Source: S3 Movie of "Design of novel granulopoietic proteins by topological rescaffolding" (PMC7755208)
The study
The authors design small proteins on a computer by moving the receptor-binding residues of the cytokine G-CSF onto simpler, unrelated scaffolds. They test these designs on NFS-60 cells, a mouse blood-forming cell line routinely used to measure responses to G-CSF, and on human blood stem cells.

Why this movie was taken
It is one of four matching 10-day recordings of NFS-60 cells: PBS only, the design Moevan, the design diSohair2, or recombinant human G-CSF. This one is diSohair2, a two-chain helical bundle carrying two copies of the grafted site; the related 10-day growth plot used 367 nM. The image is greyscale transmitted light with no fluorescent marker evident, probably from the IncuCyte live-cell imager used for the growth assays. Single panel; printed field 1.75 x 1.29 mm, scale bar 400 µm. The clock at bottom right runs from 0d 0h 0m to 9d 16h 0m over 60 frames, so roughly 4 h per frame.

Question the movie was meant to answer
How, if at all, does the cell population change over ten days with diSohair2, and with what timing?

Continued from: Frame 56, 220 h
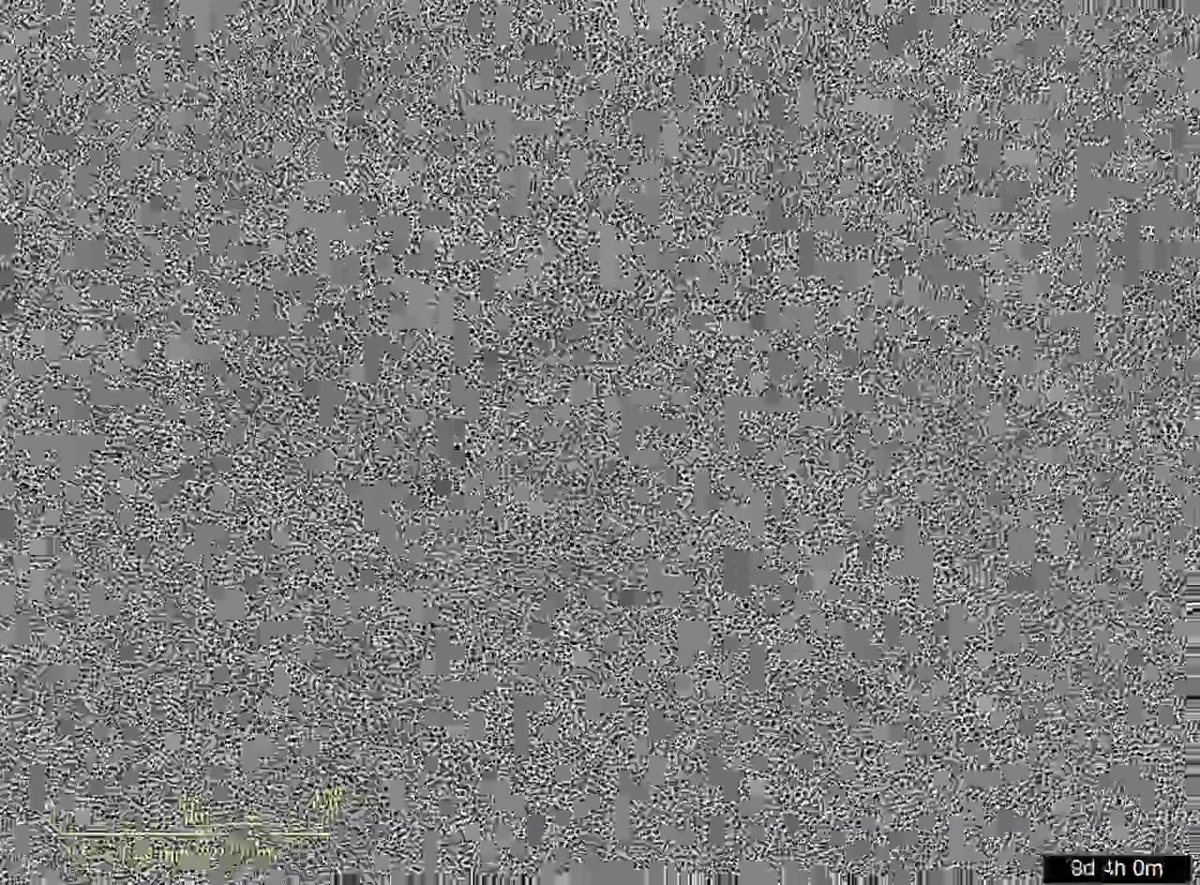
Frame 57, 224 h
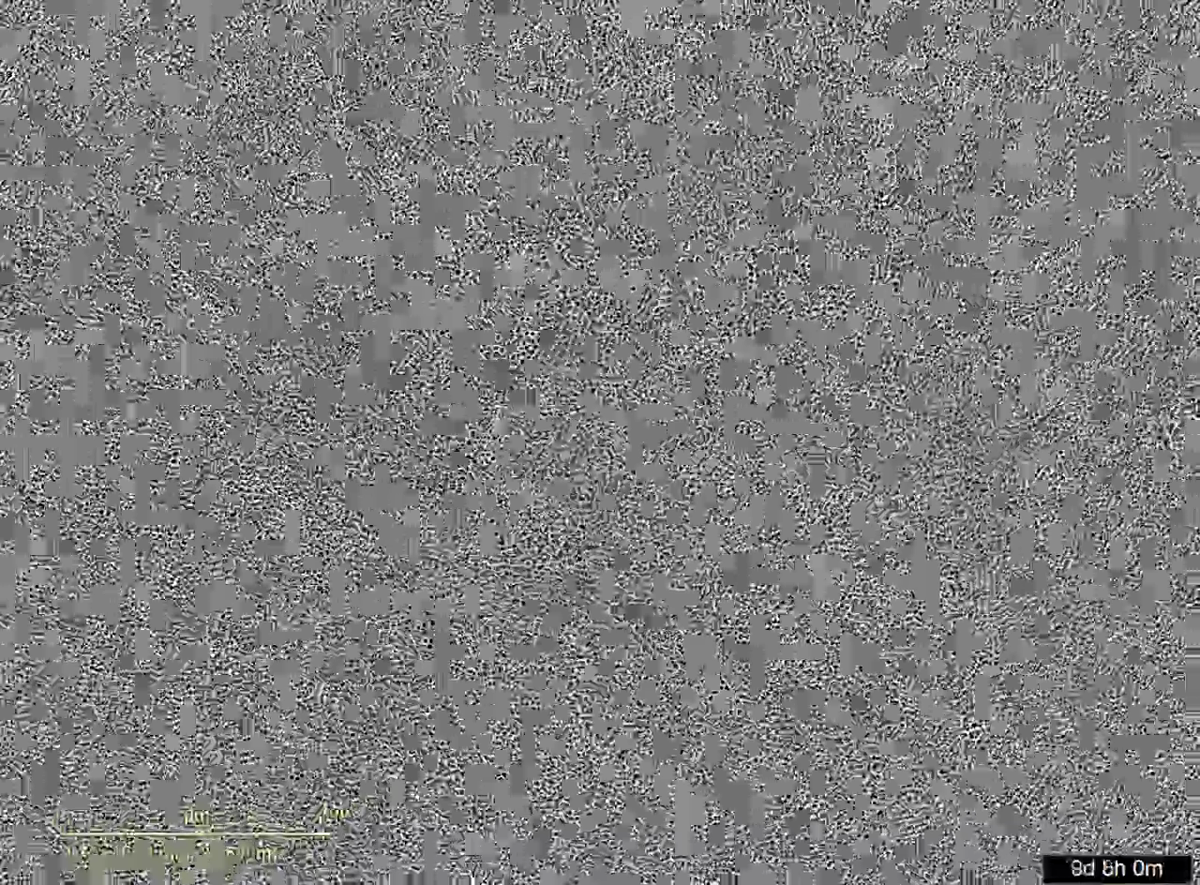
The NFS-60 population shows no change that can be trusted over these 4 h. More of the lawn is hidden behind flat, straight-edged compression blocks, but patches of small, rounded, closely packed units persist between them in every region. Dying or detaching cells would leave irregular gaps and loose debris rather than a grid, so there is no evidence that the layer has lifted off. Individual cells cannot be judged intact or dead, and some of the remaining texture may be carried over from earlier frames.

The biology is therefore inferred rather than seen: most cells have probably left the cycle or divide only slowly in spent, acidified medium, with some dying in place. Receptor stimulation by diSohair2 may well continue, but it cannot replace missing nutrients, so even a fully active ligand would allow such a plateau. Nothing here strengthens or weakens the case for its activity made by the early expansion.

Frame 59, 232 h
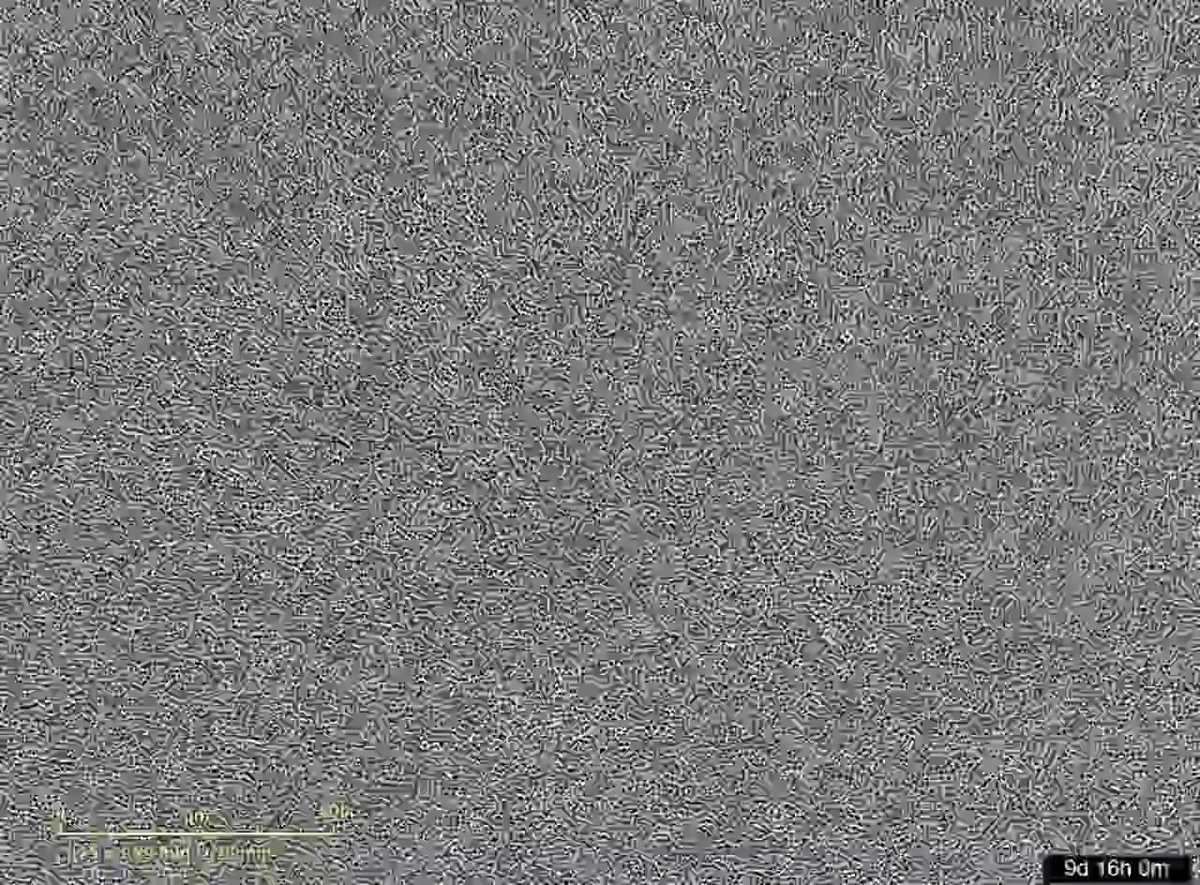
The NFS-60 population ends the recording, at 9 d 16 h, apparently still covering the floor, with no visible retraction or large-scale detachment. At 228 h about two fifths of the field was hidden by flat blocks, but at 232 h texture returns over most of it at once and the clock is legible again, if smeared. The image was therefore probably encoded afresh, making this somewhat better evidence of coverage than the frames since 212 h. Blurred patches remain and compression stripes still replace cell outlines, so neither viability nor further growth can be judged, and dead cells lying in place would also cover the floor.

Over the ten days, the cells paused for about 12–16 h, nearly doubled by 36 h and again by 60 h, closed their lawn by about 152 h and then probably reached a plateau limited by nutrients and acidification. That sustained early expansion fits diSohair2 productively pairing G-CSF receptors. Receptor signalling was never seen, but the matching PBS recording shows no such growth, so the expansion depends on the added design.

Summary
NFS-60 cells need a cytokine to survive and divide. G-CSF normally supplies it by pairing receptors in a 2:2 complex (PMC12628175), which activates JAK–STAT, ERK and AKT signalling; diSohair2 carries two receptor-binding sites and could pair receptors in a similar way. The movie shows only the population outcome.

About 3,000 cells began sparse and dispersed, then gathered into clusters by 4 h. Their number stayed flat to about 12 h while round cells enlarged by about a tenth and many elongated cells rounded up. Numbers began to rise by 16 h, nearly doubled by 36 h and nearly doubled again by 60 h. Daughters apparently stayed near their parents, so patches thickened, fused and began to pile up by 68–84 h. Bare floor fell from about 60% to 15% at 60 h and roughly half a percent at 108 h, and the last clear gaps closed by about 152 h. At 152–164 h the cells still looked mostly intact. The lawn then apparently persisted to 232 h, probably at a plateau limited by nutrients and acidification, but compression hid viability, division and scattered death.

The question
With diSohair2 present, the population expands strongly: a lag of about 12–16 h, roughly daily doubling into about day 3, near-closure by 108 h and full closure by about 152 h. The movie answers the early growth and timing clearly, best in the frames at 0, 36, 60, 68 and 116 h. It answers the full ten days only partly. Coverage saturates after about 108 h, and the 200–232 h frames suggest a persistent layer without revealing whether its cells live or divide.

The sister recordings make diSohair2 the likely cause. In PBS, from 4 h onward (its first frame shows a different, denser field) numbers drift down, many cells turn small and ragged, and most of the floor stays bare. With G-CSF the lag is the same, but numbers then rise about 2.3-fold between 12 and 36 h, against 1.9-fold with diSohair2. With Moevan growth is far slower, and the floor is not as full as here at 60 h until about 140 h. These are single wells with different starting densities, so they rank growth rather than measure potency, and receptor signalling itself is never seen.

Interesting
1. Enlarging before growth. Isolated round cells enlarged by about a tenth between 4 and 16 h before numbers took off. They did so with G-CSF too, but not with Moevan or PBS, where they shrank. Rounding up of elongated cells, by contrast, also occurred with Moevan, so it does not predict growth. Enlargement may mark cytokine-driven mass gain in G1. I am fairly sure of the size change, less sure of its cause. Imaging every 10 minutes with a FUCCI cell-cycle reporter, with and without ligand or a JAK inhibitor, would test it.

2. Gaps that outlast crowding. The central gap stayed mostly open until about 100 h while neighbouring cells packed and apparently stacked. Cell–cell adhesion or weak motility could keep daughters together. Persistence is clear; mechanism is a guess. Single-cell tracking, confocal stacks and integrin blockade would test it.

3. Tightening of the dense lawn. Spacing between packed cells fell from about 12 µm at 60 h to 10–10.5 µm by 116 h, then by only a few percent to 140 h. Most of this is probably crowding, and the G-CSF lawn tightens similarly; nutrient-limited cell-cycle exit could add to it. Confidence in the late part is low because focus and compression interfere. Measuring cell volume, EdU uptake and viability, then replenishing medium or diSohair2 separately, would distinguish these and identify what limits growth.

